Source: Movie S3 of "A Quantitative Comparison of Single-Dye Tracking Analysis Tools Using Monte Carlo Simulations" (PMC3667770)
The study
The authors compare two ways of extracting diffusion coefficients from short single-particle tracks, first on simulated movies and then on receptors for bacterial lipopolysaccharide (LPS) in the plasma membrane of live mouse macrophages.

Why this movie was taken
It is a typical raw recording of the real data, before band-pass filtering. Wild-type macrophages (the methods describe the RAW 264.7 mouse line; the caption says only "wild-type") were incubated on ice with LPS carrying the dye AlexaFluor 488, washed, dropped onto a cleaned glass coverslip and imaged at 37°C by TIRF microscopy, which lights only the zone next to the glass. Bright spots report labelled LPS, which the authors take to be bound to its receptors CD14 or TLR4. No drug treatment is mentioned for this movie. Single greyscale panel, no printed clock or scale bar. The methods give 28.6 frames per second (elsewhere a 33 ms interval), so 151 frames would last about 5 s; camera pixel 106 nm, making the field roughly 23 µm wide if not rescaled.

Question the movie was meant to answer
How do individual labelled LPS spots behave over time at the macrophage surface?

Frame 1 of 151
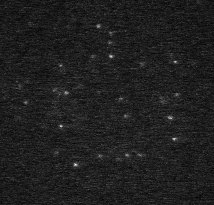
The macrophage's lower plasma membrane, pressed against the glass, carries scattered LPS that it has captured as a sentinel of bacterial infection. From other work, CD14, a lipid-anchored protein in the outer leaflet, picks up LPS and passes it to TLR4 with its partner MD-2; LPS then pairs two TLR4–MD-2 complexes, which start inflammatory signalling from the membrane and, after uptake, from endosomes. Loading on ice lets LPS bind while largely blocking that uptake; at 37°C the membrane is fluid again, so receptors can diffuse, be held by the cortical actin, or be internalised. The experiment asks how each labelled LPS moves.

At this moment roughly two dozen separate LPS spots lie across a patch about 15–17 µm wide, with almost none above or below it, which probably marks the cell's footprint, although no cell edge is visible. The sparse labelling should allow individual spots to be followed. Their brightness varies: some are compact and bright, others faint and spread out. The bright ones may carry several dyes or clustered LPS, whereas the faint ones may sit farther from the glass or be moving during the exposure. One frame cannot show mobility, nor tell CD14 from TLR4 or from LPS stuck to the glass.

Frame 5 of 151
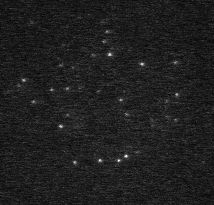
The captured LPS is already moving differently from spot to spot only about 0.13 s later, as expected when receptors diffuse in a fluid membrane with obstacles. One bright spot in the lower left of the patch stays within roughly 0.1 µm, and several others barely shift. A spot low in the footprint has moved about 0.5 µm, and one near the left margin, if correctly linked through a frame where it is lost, about 0.8 µm. Thermal diffusion could explain both displacements, without active transport. The still LPS may be held by cortical actin or in a larger receptor complex, or simply be stuck to the glass.

Brightness changes just as fast: one nearly immobile spot goes faint, bright, faint and bright again in place, so faintness in one frame is a poor guide to dye number or speed. Dye blinking or small membrane movements through the thin lit zone could do this. A bright spot near the right margin dims and disappears; bleaching, departure from that zone and internalisation cannot be separated here.

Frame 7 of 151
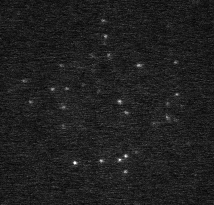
The LPS pool at the lower membrane keeps splitting into held and mobile spots. Over about 0.07 s, several spots along the lower footprint, including two close neighbours about 0.8 µm apart, shift by less than 0.2 µm. Others travel further: one at the upper right jumps about 0.4 µm in one frame, then barely moves in the next, and one near the top drifts about 0.5 µm. Uneven steps like these are expected of free diffusion and need not mean trapping. A mid-left spot may have jumped about 1 µm, but that is fast enough for a membrane receptor that two different molecules could have been linked.

A new spot emerges just below the lower group, faint and then brighter, so LPS probably entered the lit zone or a dark dye recovered. Two bright spots, upper centre and lower left, fade nearly in place; bleaching, blinking or membrane lifting fit better than sideways escape.

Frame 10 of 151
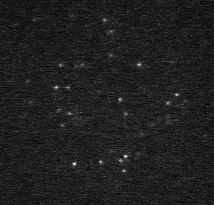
The LPS on the lower membrane keeps both a held and a mobile population over this ~0.1 s. All five spots along the lower footprint, including the close pair, stay within 0.2 µm, so whatever holds them, whether cortical actin, a larger complex or the glass, has not let go. Others travel: a spot near the top takes three steps in roughly the same direction, about 0.75 µm in total, and spreads out, probably blurred by its own motion or moving away from the glass. One mid-left moves about 0.4 µm. Three steps are too few to separate directed motion from diffusion.

Several spots vanish or dim for one frame and return nearly in place, among them the lower-left one and the newcomer below the lower group. That recovery rules out complete bleaching or internalisation for these. Neighbours stay bright meanwhile, favouring dye blinking or very local membrane movement over broad lifting. A mid-left spot disappears and two faint ones appear nearby, too ambiguous to link.

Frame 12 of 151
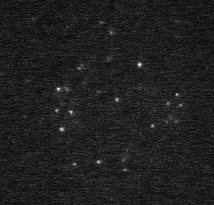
LPS on the lower membrane still moves in small, uneven steps. Over about 0.07 s the spot at the left end of the lower footprint and the upper-right one of the right-hand group barely shift. The lower-left spot, which had stayed within about 0.1 µm at the start, now travels about 0.4 µm, and one in the upper centre a similar distance. The lower-left spot looks smeared and then ends compact and brighter; slowing, or settling nearer the glass, could explain that, as could dye fluctuation. If it is still the same molecule, it was not stuck to the glass.

The close pair along the lower footprint resolves to one spot. The brighter member vanishes in a single frame, and the dimmer one holds its place briefly, then fades. If the two receptors had come together, their combined signal should have sat between them and been brighter than either, so pairing is unsupported; bleaching, blinking or fast escape fit better. Below them, the newcomer disappears and returns within about 0.15 µm, supporting reversible darkness there. On the right, a faint spot brightens almost in place, so LPS can also become visible without sideways arrival.

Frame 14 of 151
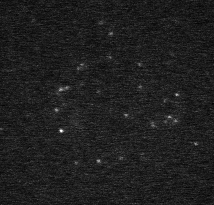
LPS on the lower membrane stays patchily mobile, with local conditions changing its visibility over about 0.07 s. On the right, three faint neighbours within about 1 µm brighten almost in place by the next frame; then one dims again. Coincident brightening would be unusual for independent blinking, so the membrane there may briefly have moved closer to the glass, although three dyes are weak evidence. About 1.5 µm above them, one spot disappears and another fades.

At mid-left, two LPS spots approach from about 0.9 to 0.7 µm apart but remain separate, so this is proximity, not receptor pairing. The lower-left spot pauses within about 0.15 µm after its move, and the lower-centre one remains held. The bright upper-right-centre spot dims without moving, fitting dye loss or a small change in depth.

The central spot moves about 0.25 µm, then is lost as another appears nearly 2 µm away. The newcomer lies within about 0.1 µm of a neighbour that went dark two frames earlier, so that neighbour has probably recovered in place. One molecule jumping between the two would need roughly 20 µm²/s, against about 0.1 µm²/s measured for CD14 at the basal membrane of RAW 264.7 macrophages (PMC7652837).

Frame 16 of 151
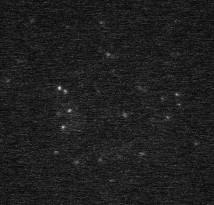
The bright lower-left LPS moves again after its pause, and dims. It steps about 0.1 µm and then about 0.3 µm, mostly back toward where it had been. If it is still the same molecule, this second move supports that it was not permanently stuck to the glass; a cortical-actin corral or transient complex that holds it loosely is possible, as is chance in slow diffusion. The recovered central spot stays within about 0.2 µm.

The mid-left pair comes no closer, remaining about 0.6–0.7 µm apart, so pairing is still unsupported; which member is brighter alternates, or the two are switching identity.

Just below them, LPS reappears within about 0.3 µm of a spot that had gone dark for two frames, so its loss was probably reversible. A faint spot over 1 µm away persists throughout, so it did not supply the new signal.

On the right, two of the three neighbours vanish and one stays, which weakens my suggestion of shared membrane approach. A spot at the lower right disappears and returns in place, dimmer, so its loss was reversible too.

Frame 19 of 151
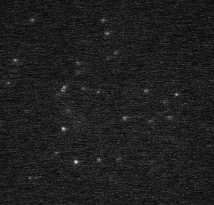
Two labelled LPS molecules on the lower membrane now come close enough to blur together, the nearest approach so far to receptor pairing. Over about 0.1 s, the mid-left pair closes from about 0.7 to 0.5 µm and appears as one spot for a frame, then as two touching peaks about 0.3 µm apart. Random diffusion can bring receptors this close. The merged spot is not clearly brighter than one bright partner and a faint spot appears nearby, so one may have darkened or moved off; a lasting complex is not shown.

The spot below them holds still, then fades in place. At the left end of the lower footprint, the held LPS stays within about 0.1 µm while its signal nearly triples to become the field's brightest, so its dimming was reversible and independent of movement. Some 3.5 µm above it, the lower-left LPS that had moved and dimmed stays within about 0.25 µm and also regains brightness.

In the upper centre, LPS disappears as another appears 2.2 µm away, too far for one membrane-bound molecule. It then barely moves, so it probably became visible there.

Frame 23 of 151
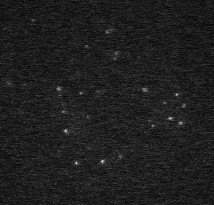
The mid-left LPS pair does not become a lasting receptor complex on this evidence. Over about 0.14 s the two peaks separate to roughly 0.5 µm, then a single spot remains near the left partner's position, no brighter than before, and hardly moves for three frames. The other LPS has more likely gone dark or moved off than joined it.

Along the lower footprint, one spot makes small rightward steps, then a larger downward one, totalling about 0.4 µm as it brightens. Slow diffusion suffices to explain this, while its bright left neighbour stays held.

LPS also leaves and becomes visible locally. A spot near the left margin fades over several frames almost in place; a single dye bleaching would go in one step, so a rise from the glass, several dyes or blinking fit better. The central spot is lost in one frame. At the lower right, a spot emerges faintly, brightens and stays within about 0.2 µm, probably a dye recovering or LPS nearing the glass.

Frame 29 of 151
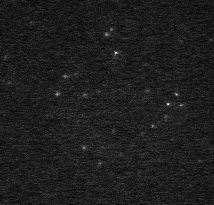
LPS on the lower-left part of the membrane drops out of view over about 0.2 s. Four bright spots there are lost within two or three frames, but not alike. The bright lower-left one slides roughly 0.6 µm and dims gradually. The spot above it brightens, then fades. The two held ones along the lower footprint go abruptly, the left after an earlier blink; a faint spot later returns within about 0.3 µm of the right one. Timing this close hints at the membrane lifting, but another LPS in their midst stays put and brightens, so broad lifting or uptake is unlikely; local movement and dye loss fit better.

At the top, one smeared signal resolves into two LPS spots that end about 0.7 µm apart. They overlap or show singly on the way, so this was proximity, not stable pairing.

On the right, one spot brightens with little displacement while a neighbour 1.5 µm away fades, again pointing to changes specific to each molecule. Another nearby stays held throughout.

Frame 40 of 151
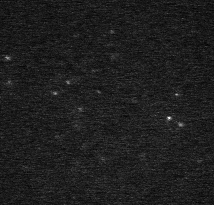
LPS on the lower membrane now gives its clearest contrast between wandering and held receptors, over about 0.38 s. One mid-left spot works its way about 1.5 µm down the footprint in uneven steps, nearly all in one direction. At roughly 4 µm/s this run is fast for motor transport. With steps of this size, undirected diffusion would carry a receptor so far about one time in fifty, so one such run among many spots may be chance; its faintness midway leaves the link uncertain. Meanwhile a spot at the upper right stays within about 0.1 µm, as does a faint one near the centre that has been visible in place since the start. The mid-left neighbour wanders left, then partly back.

Both held LPS spots of the lower footprint come back. The left one reappears within about 0.2 µm after two dark frames and stays bright for about 0.3 s, and the right one returns within about 0.2–0.3 µm. Their abrupt loss was therefore reversible, not uptake, if these are the same molecules.

The top pair closes from about 0.7 to 0.4 µm, then leaves a single spot, no brighter, which fades. One partner probably went dark, so pairing remains unsupported.

On the lower right, two LPS spots about 1.4 µm apart brighten and dim out of step before both shine, favouring molecule-specific blinking or local depth changes over shared lifting.

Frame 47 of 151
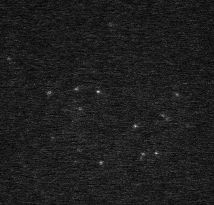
LPS on the lower membrane shows three kinds of mobility within about 0.25 s. The upper member of the mid-left pair drifts about 1.1 µm toward the lower right in steps averaging a little over 0.2 µm. Those steps imply local diffusion near 0.4 µm²/s, and undirected steps of that size would carry it this far about one time in thirty, so this second persistent run still does not require motors. It is faster than the average for CD14 at the basal membrane of RAW 264.7 macrophages, about 0.1 µm²/s with antibody labelling (PMC7652837), so its speed does not identify the receptor. Just below, another LPS wanders about 0.5 µm and comes back almost to its start, as a loose actin corral might cause; chance remains possible.

The upper-right and central spots stay within about 0.1 µm. The central one dims briefly, then jumps to about two and a half times its former brightness in one frame without moving. A second dye recovering on the same fixed object would do that, so visibility changes independently of mobility. The upper left-margin spot likewise appears to return nearly in place after several dark frames, arguing against uptake if it is the same LPS.

On the right, one bright spot shows two peaks, then one, then two dimmer peaks about 0.6 µm apart. Crossing or blinking neighbours fit better than a lasting receptor pair.

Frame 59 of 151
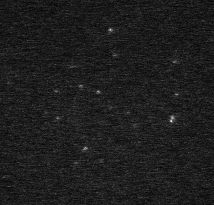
Two LPS signals on the right of the footprint now stay together longer than any pair so far, weakening my earlier view that they were just crossing or blinking. About 0.7 µm apart at first, they blur into one bright spot, then show two touching peaks still roughly 0.4 µm apart at the end. They are within about 0.5 µm for some 0.3 s and become the field's brightest signal. That separation is far larger than a TLR4 dimer, so sharing a small corral or membrane domain fits better than direct pairing.

The central LPS stays within 0.1 µm for 0.4 s while its neighbour 2 µm away wanders about 0.5 µm, so restraint is local. The lower central held spot dims early and stays faint in place, perhaps because some of several dyes bleached. The top spot fades and recovers within about 0.2 µm, again reversibly. At lower left, one LPS vanishes as another appears 2 µm away and holds still, probably a different molecule.

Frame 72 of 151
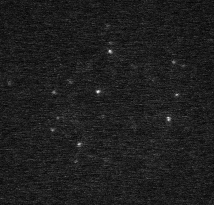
Two LPS signals on the right of the footprint now appear to travel together, not just linger side by side. Over about 0.45 s they move together roughly 0.5 µm leftward, then slightly back, alternately blurring into one spot and showing two peaks no more than about 0.5 µm apart. This weakens my fixed-corral idea; a mobile cluster or shared membrane domain fits better, though one partner may briefly go dark.

LPS also switches between pausing and moving. Above the lower footprint, a spot pauses, shifts down, climbs about 0.8 µm while smeared, then settles again, so it was not stuck to the glass. In contrast, the lower-left LPS that appeared earlier and held still keeps within about 0.1 µm, about 4 µm away. In the upper centre, a diffuse wanderer settles within about 0.2 µm and becomes compact and bright, consistent with capture or closer approach to the glass.

The mid-left spot drifts about 1.1 µm and fades, still within diffusion's reach. The central spot brightens by about half again without moving, so its restraint persists.

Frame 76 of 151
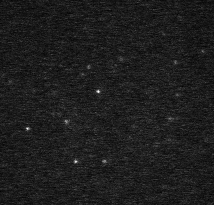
LPS on the lower membrane is mostly changing visibility rather than place over this ~0.14 s. On the right, the pair that travelled together still shows two peaks, then a single compact one, and ends as a faint smear within about 0.2 µm. One partner going dark and then the other dimming fits better than a cluster breaking apart, but its persistence can no longer be tested.

At the top, three LPS spots in a column fade almost together and are lost within three frames. Local membrane lifting is possible, though a faint neighbour about 1.5 µm away persists.

Two LPS spots appear above the mid-left one and stay within about 0.5 µm. At lower left, the held LPS goes dark as a smeared spot appears about 0.8 µm away, then slows and sharpens, as expected of brief restraint. Whether the held molecule broke free or a different one became visible cannot be told. A bright arrival nearly 3 µm from a lost neighbour is probably a different molecule.

Two lower spots brighten almost in place; if one is the held spot I thought had bleached, its dimming was reversible. The central LPS stays restrained, while the upper-right one, equally still since the start, begins to dim in place.

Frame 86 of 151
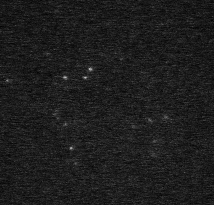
Two LPS molecules above the middle of the footprint meet and part within about 0.35 s, as independently diffusing receptors would. They close from about 1 to 0.5 µm, linger for a few frames, then separate to about 1 µm. For single frames they blur into one or only one is seen, and neither merged signal is brighter, so this is a brush past each other rather than shown pairing. Their left neighbour drifts about 0.6 µm while blurred and ends compact and bright, consistent with slowing or settling nearer the glass.

The two stillest LPS spots are now lost. The upper-right one, in place for about 2.7 s, finishes fading. The central one, in place for about 3 s, first drops by about 40% in one step, then vanishes within two frames. Several dyes bleaching or blinking one after another on one fixed object fit that staircase best; uptake cannot be excluded. Neither had moved by more than the roughly 0.02–0.03 µm that limits the measurement, so either may have been stuck to the glass. The bright lower-left one is lost just as abruptly.

The left held spot of the lower footprint dims, becomes one of the brightest, then dims again in place. This strengthens the case that its dimming is reversible. Another LPS about 1.6 µm above it brightens as it fades, so broad membrane lifting again fits poorly.

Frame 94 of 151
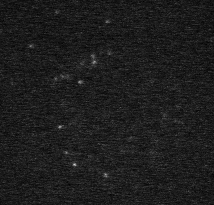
Labelled LPS on the lower membrane moves, pauses and probably escapes restraint over this ~0.28 s. The bright lower-left LPS shifts roughly 0.7 µm while dimming, then stays within about 0.15 µm; just below, the left held spot brightens again in one frame and does not move, so its darkness is again reversible. To its right, an LPS spot lingers, then moves about 0.8 µm in three frames, as release from a weak corral could allow, though free diffusion also suffices.

Of the pair that brushed past, the upper LPS climbs about 0.6 µm and the lower disappears; a spot emerging about 0.5 µm away could be its return. Their left neighbour becomes two or three faint peaks. A cluster separating or hidden neighbours becoming visible could explain this.

Across the right side, several already faint LPS signals nearly vanish together, so local membrane lifting remains plausible there, but one returns within about 0.2 µm, arguing against its uptake.

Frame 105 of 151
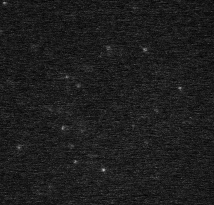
LPS on the lower membrane is mostly restrained over this ~0.38 s, while its visibility changes much faster than its position. Two mid-left spots about 1.5 µm apart each stay within 0.3–0.4 µm over the last ~0.2 s. Their brightness varies largely out of step, so dye fluctuation or very local depth changes fit better than one membrane lift. The left lower spot fades and recovers twice within about 0.3 µm, again reversibly.

Of the pair that brushed past, the upper spot is soon lost. An LPS that had appeared just above it holds for about 0.25 s beside faint, shifting neighbours. Then all are lost within a few frames, so bleaching, blinking or local lifting fits better than sideways escape.

Others keep creeping: the lower-centre spot dims, recovers and climbs about 0.6 µm, within slow diffusion's reach.

On the right, LPS appears at separate places and times. One spot settles within about 0.3 µm, then disappears just after its brightest. This weakens my idea of shared lifting there.

A bright spot at the top-left corner makes my estimate of the footprint's upper limit unreliable. Two faint spots beyond the patch, at the far left and upper right, show no measurable movement, as expected of LPS stuck to bare glass, although the cell edge is not seen.

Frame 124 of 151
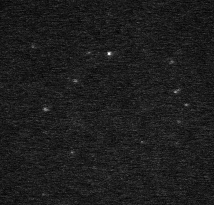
LPS on the lower membrane stays largely restrained over this ~0.66 s, while its visibility comes and goes. On the right, three LPS positions in a column recur within about 0.5 µm from the time each is seen, despite dark spells at different times. That suits corralled receptors with blinking dyes, though some returns could be different molecules. Near the centre, a spot appears, keeps within about 0.1 µm for roughly 0.35 s, then fades. It lies almost 3 µm from where the long-held central LPS vanished, so it is probably different LPS; a spot was seen at this same place briefly about 1.2 s earlier.

Of the two mid-left spots 1.5 µm apart, the left drifts about 1 µm and disappears, while the right nearly vanishes, then settles within 0.3 µm. Below them, a held spot brightens sharply, then is gone as LPS almost 3 µm away becomes bright. That second spot is already faintly visible beside the first, and has lit at nearly the same place before, so these are two molecules rather than one that jumped.

In the upper centre, LPS becomes the field's brightest spot and moves less than 0.5 µm, so several dyes, or closer approach to the glass, are plausible.

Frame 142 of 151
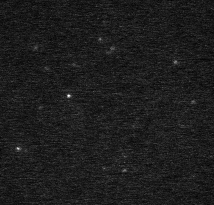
LPS on the lower membrane separates into truly restrained and slowly creeping receptors over this ~0.63 s. The uppermost spot of the right-hand column shifts about 0.4 µm, then stays within roughly 0.15 µm for half a second, as a corral or cortical tether would produce. The one below it holds briefly, then creeps about 0.8 µm outward. That weakens my corral reading for this receptor, unless it escaped; slow diffusion suffices.

In the upper centre, the brightest LPS dims almost in place, and two touching peaks about 0.6–0.7 µm apart persist there for 0.2 s. They brighten only for a frame or two and stay separate, so they look like neighbours rather than a receptor pair. The left mid-left spot also dims while staying within about 0.6 µm, consistent with dye loss.

The other mid-left spot disappears as a bright one emerges about 2 µm away and holds within 0.1 µm. Crossing that distance in one frame would need roughly 30 µm²/s, so this is probably different LPS that became visible or arrived there.

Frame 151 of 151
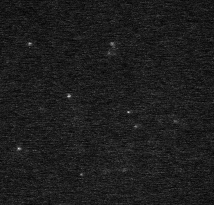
LPS on the lower membrane ends as it began, with held and wandering molecules side by side. Over ~0.3 s, the bright mid-left LPS stays within 0.1 µm, while the lower-left one shifts about 0.4 µm, pauses, then returns near its start without going dark, as a loose corral or chance return could produce. The upper-left LPS moves about 0.6 µm, then stays within 0.25 µm and sharpens, consistent with slowing or settling nearer the glass.

The upper-centre neighbours separate from about 0.6 to 1 µm, further evidence against stable pairing.

The restrained LPS at the top of the right-hand column vanishes without first moving away, fitting dye loss, though uptake remains possible. On the lower right, one spot emerges and brightens in place, while two others reappear within 0.2 µm, again suggesting reversible darkness.

Only about ten spots remain, against roughly two dozen initially, and most of that fall came in the first 1.3 s. Bleaching probably contributes; uptake cannot be excluded. Frequent disappearance limits tracks to short stretches, and neither receptor identity nor signalling is shown.

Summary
Macrophages detect bacterial LPS through receptors: from other work, CD14 captures it and passes it to TLR4–MD-2. Here, labelled LPS on the lower membrane reports where such receptors probably sit and how they move.

From the start, held and wandering LPS coexisted. Along the lower footprint, several spots stayed within about 0.2 µm during frames 5–10 (0.2–0.35 s), while others moved 0.4–0.8 µm. One travelled about 1.5 µm during frames 29–40 (1.0–1.4 s), and another about 1.1 µm by frame 47 (1.6 s). Diffusion can explain both. Two spots, central and upper right, stayed put for about 3 s without measurable movement, then were lost by frames 78–86 (2.7–3.0 s).

Neighbours met and parted. A right-hand pair seemed to stay and travel together during frames 47–72 (1.6–2.5 s), before fading. Spots often darkened and returned in place. Visible spots fell from nearly thirty per frame at first to about 17 by frames 31–40 (1.0–1.4 s), then slowly to 10–15 at the end; bleaching probably contributes, without excluding uptake. Held and slowly moving LPS still coexisted at the end.

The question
The movie answers this partly. Individual LPS spots behave differently: some do not measurably move, some jiggle within a few tenths of a micrometre, some wander by about a micrometre, and some alternate between pausing and moving. Frames 29–47 show the contrast best, with held central and upper-right spots beside travelling mid-left ones; frames 59–72 show a paused spot moving again. Frames 4–10 and 86–105 show disappearance and return in place, which breaks tracks. In the first second, about 7% of bright spots were missing in the next frame, and about half of those came back within 0.3 µm within a few frames; no bright spot dropped out like this in the authors' simulated movie. The movie does not establish the cause of restraint, receptor identity, pairing or uptake. Diffusion coefficients are only rough: longer tracks of moving spots average near 0.2 µm²/s, close to the 0.1 µm²/s reported for CD14 at the basal membrane of RAW 264.7 macrophages (PMC7652837), and several long links are uncertain.

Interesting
First, "held" LPS is of two kinds. The central and upper-right spots scatter by only 0.02–0.03 µm over about 3 s, no more than faint spots lying outside the patch, so they may be LPS stuck to glass. The left held spot of the lower footprint, seen at the same site for about 3.7 s, moves measurably, but its displacement stops growing at about 0.2 µm, as a receptor in a corral would. The difference in motion is fairly clear; the causes are not. Imaging actin or clathrin alongside LPS, perturbing actin, and testing cell-free glass and receptor-deficient cells would help.

Second, the central spot changed brightness in steps without moving: up at frames 43 and about 65, down at 78, and gone by 86. Several dyes on one object, or LPS aggregates, could do this; confidence is moderate. Counting bleaching steps on LPS spread on bare glass would test it.

Third, the right-hand pair moved about 0.5 µm together during frames 59–72. A mobile cluster or shared membrane domain is possible; confidence is low because of blinking and overlap. Two-colour LPS tracking could test correlated motion.

Fourth, some LPS slows and sharpens, as in the upper centre during frames 59–72. Transient capture or closer glass contact could cause this; confidence is moderate for slowing, low for cause. Faster tracking with axial position and a membrane dye would separate them.

